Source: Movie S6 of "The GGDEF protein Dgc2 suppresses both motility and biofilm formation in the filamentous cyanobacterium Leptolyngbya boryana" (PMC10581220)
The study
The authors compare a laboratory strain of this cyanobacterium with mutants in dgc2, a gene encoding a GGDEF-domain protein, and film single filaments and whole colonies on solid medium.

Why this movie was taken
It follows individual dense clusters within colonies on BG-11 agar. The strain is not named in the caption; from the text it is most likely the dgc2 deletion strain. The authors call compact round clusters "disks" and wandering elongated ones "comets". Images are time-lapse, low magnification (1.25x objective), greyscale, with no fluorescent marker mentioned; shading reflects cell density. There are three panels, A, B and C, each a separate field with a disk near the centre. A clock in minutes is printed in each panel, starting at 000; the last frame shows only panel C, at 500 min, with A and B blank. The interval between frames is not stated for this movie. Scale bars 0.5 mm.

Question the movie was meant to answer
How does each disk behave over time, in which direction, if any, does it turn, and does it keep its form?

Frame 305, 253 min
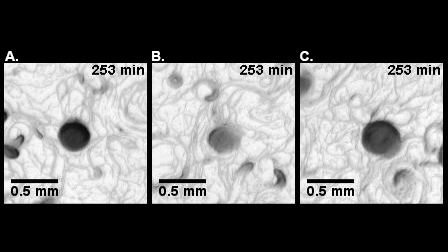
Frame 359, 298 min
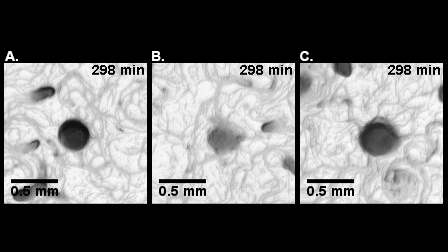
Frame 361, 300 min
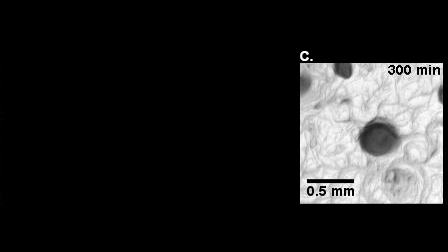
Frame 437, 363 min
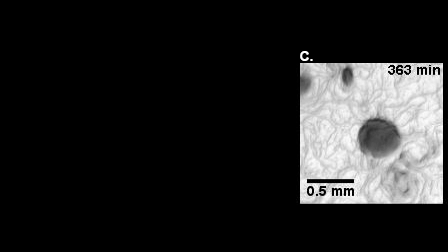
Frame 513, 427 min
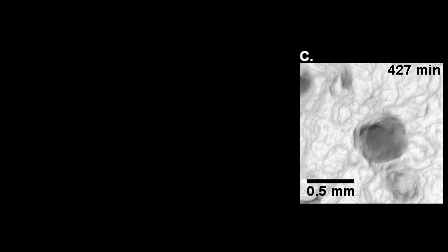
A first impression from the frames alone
A dense, coherent disk reverses its rotation from counterclockwise to clockwise without visible collision. The notes measure counterclockwise turning until about 335 min, a halt, then clockwise turning at 2-3 degrees per minute by 350-360 min. No comet touches the disk then and it stays one compact body. The rim seems to reverse before deeper layers. Reversal inside dense clusters was rarely seen in Pseudanabaena (cited in the notes). A change across much of the disk within 10-20 min suggests that many filaments flip together, or that a growing minority of opposed filaments tips a tug-of-war. The long slowing beforehand (from 4-5 to about 1-1.5 degrees per minute) fits the second; that mechanism is inference.

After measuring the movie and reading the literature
Spinning cyanobacterial disk reverses direction, then falls apart
A compact disk of gliding cyanobacterial filaments that had turned counterclockwise for over five hours stopped and turned clockwise within about 20 minutes, then shed its rim two hours later; the authors already report this reversal in the movie legend and text.

Neither the cause nor the mechanism could be tested: single filaments are not resolved and nothing was manipulated. The comparisons available go against a merger being enough. What stands is the description, for one disk: of four followed closely, only panel C's clearly reversed.

That disk turned counterclockwise at about 3-4.5 degrees per minute until roughly 165 min, at about 2 between 240 and 335 min, and clockwise at about 3 by 355-380 min. A synthetic rotation was recovered at the right speed outside the core. All sectors of the middle-to-outer disk changed sign between 337 and 342 min, so it is not a moving highlight. The first reader was right that the rim led: the outer ring turned about 6.5 min before the inner one (3-11.5 min). The core is too faint to time, and one transmitted image cannot separate layers in depth.

The first reader's argument from long slowing does not hold. A stream of filaments joined from below at about 170-245 min; the outer layers stalled, and the disk resumed larger and at half speed, which it kept until the reversal. No dark comet touched the rim at the reversal itself.

Did that merger tip the balance? I give it 40%. Pseudanabaena disks changed direction only exceptionally, upon such mergers. But panel A was hit and did not reverse. The Movie S7 disk also slowed and grew at about 400 min, from 15 to 12 degrees per minute, then stayed counterclockwise to 820 min and stopped without reversing. In Movie S3C another Delta-dgc2 disk probably reversed near 740-780 min without growth or visible contact beforehand. A coordinated flip, an intrinsic tug-of-war and an inward-spreading second layer therefore remain open; the test meant to exclude the last did not beat its null. The reversal seen in S3B is this same disk, matched by its surroundings, and is not a repeat.

The finding is in the source paper. The Movie S6 legend and the text state the change from counterclockwise to clockwise and the collapse that followed. Fig 6B is its kymograph according to the legend; the image is not offered here, after two attempts. Supplement figures S6, S8 and S9 were viewed. Left over, and not found in the passages read, is the timing by radius and the slowing after a merger: a footnote on one disk. Interest is low.

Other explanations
1. Shading or surface streaks only: <5%. Several radii and all sectors change sign; depth remains unresolved.
2. Coordinated flip of filaments: about 30%. For: sharp change, speed -3 after +2. Against: not all radii at once (6.5 min lag); filament reversals rarely seen inside dense Pseudanabaena clusters.
3. Intrinsic tug-of-war or ageing, without a merger: about 20%. For: S3C candidate reversed without growth after slowing from ~6 to ~1-3 deg/min. Against: S7 slowed from 18 to 7 deg/min and stopped without reversing; in S6C the slowing was a step, not a drift.
4. A separate CW layer replacing the CCW one, spreading inward from the rim: about 5-10%. For: rim lead. Against: V-shaped streaks in the kymographs. The time-mirror test that should exclude it (0.21-0.34 near 342 min) failed to beat its null (95th percentile 0.25-0.56).
These overlap: a merger could trigger 2, 3 or 4.

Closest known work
PMC10581220 (source, opened): the same event; reversal and collapse reported, kymograph by legend. PMC8365994 (nearest other paper, opened in passages): Pseudanabaena disks normally keep direction; change seen only exceptionally after merging with a wandering cluster. Same kind of event; differs in species and in lacking a CCW bias. PMC11929451 (opened, passages): periodic reversals of swimming-bacteria vortices confined in wells; different physics (fluid, fixed wall). PMC12286601 (opened, passages): reversals of single gliding filaments. PMC12956854 (opened, passages): chiral gliding of single filaments, backtracking after reversal. The source also cites Flavobacterium johnsoniae vortices that move CW just before stopping (not opened). Left as possibly new: only timing by radius, and the slowing after a merger, in one disk (slowing also in S7).

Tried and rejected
Correlation without removing static signal gives near-zero rim speed because stationary trails dominate. Time-mirror test did not beat its null. Template match of S6C in S3B failed (best about 0.65, inconsistent times). First S7 run tracked the wrong object and its numbers are discarded; the rerun with a checked centre, tracked and fixed, is used. The S3B contact measure in a check is unusable (dark border and neighbours). S3 sampling aliases fast disks (one control exceeds the lag range). S6B shows weak CW-to-positive values (+0.6 to +0.9) at 180-240 min while shedding; not counted either way. A cluster in S3A changed sign near 560 min while moving or merging; not counted. Not possible here: tracking labelled filaments, or experimentally imposing a merger.

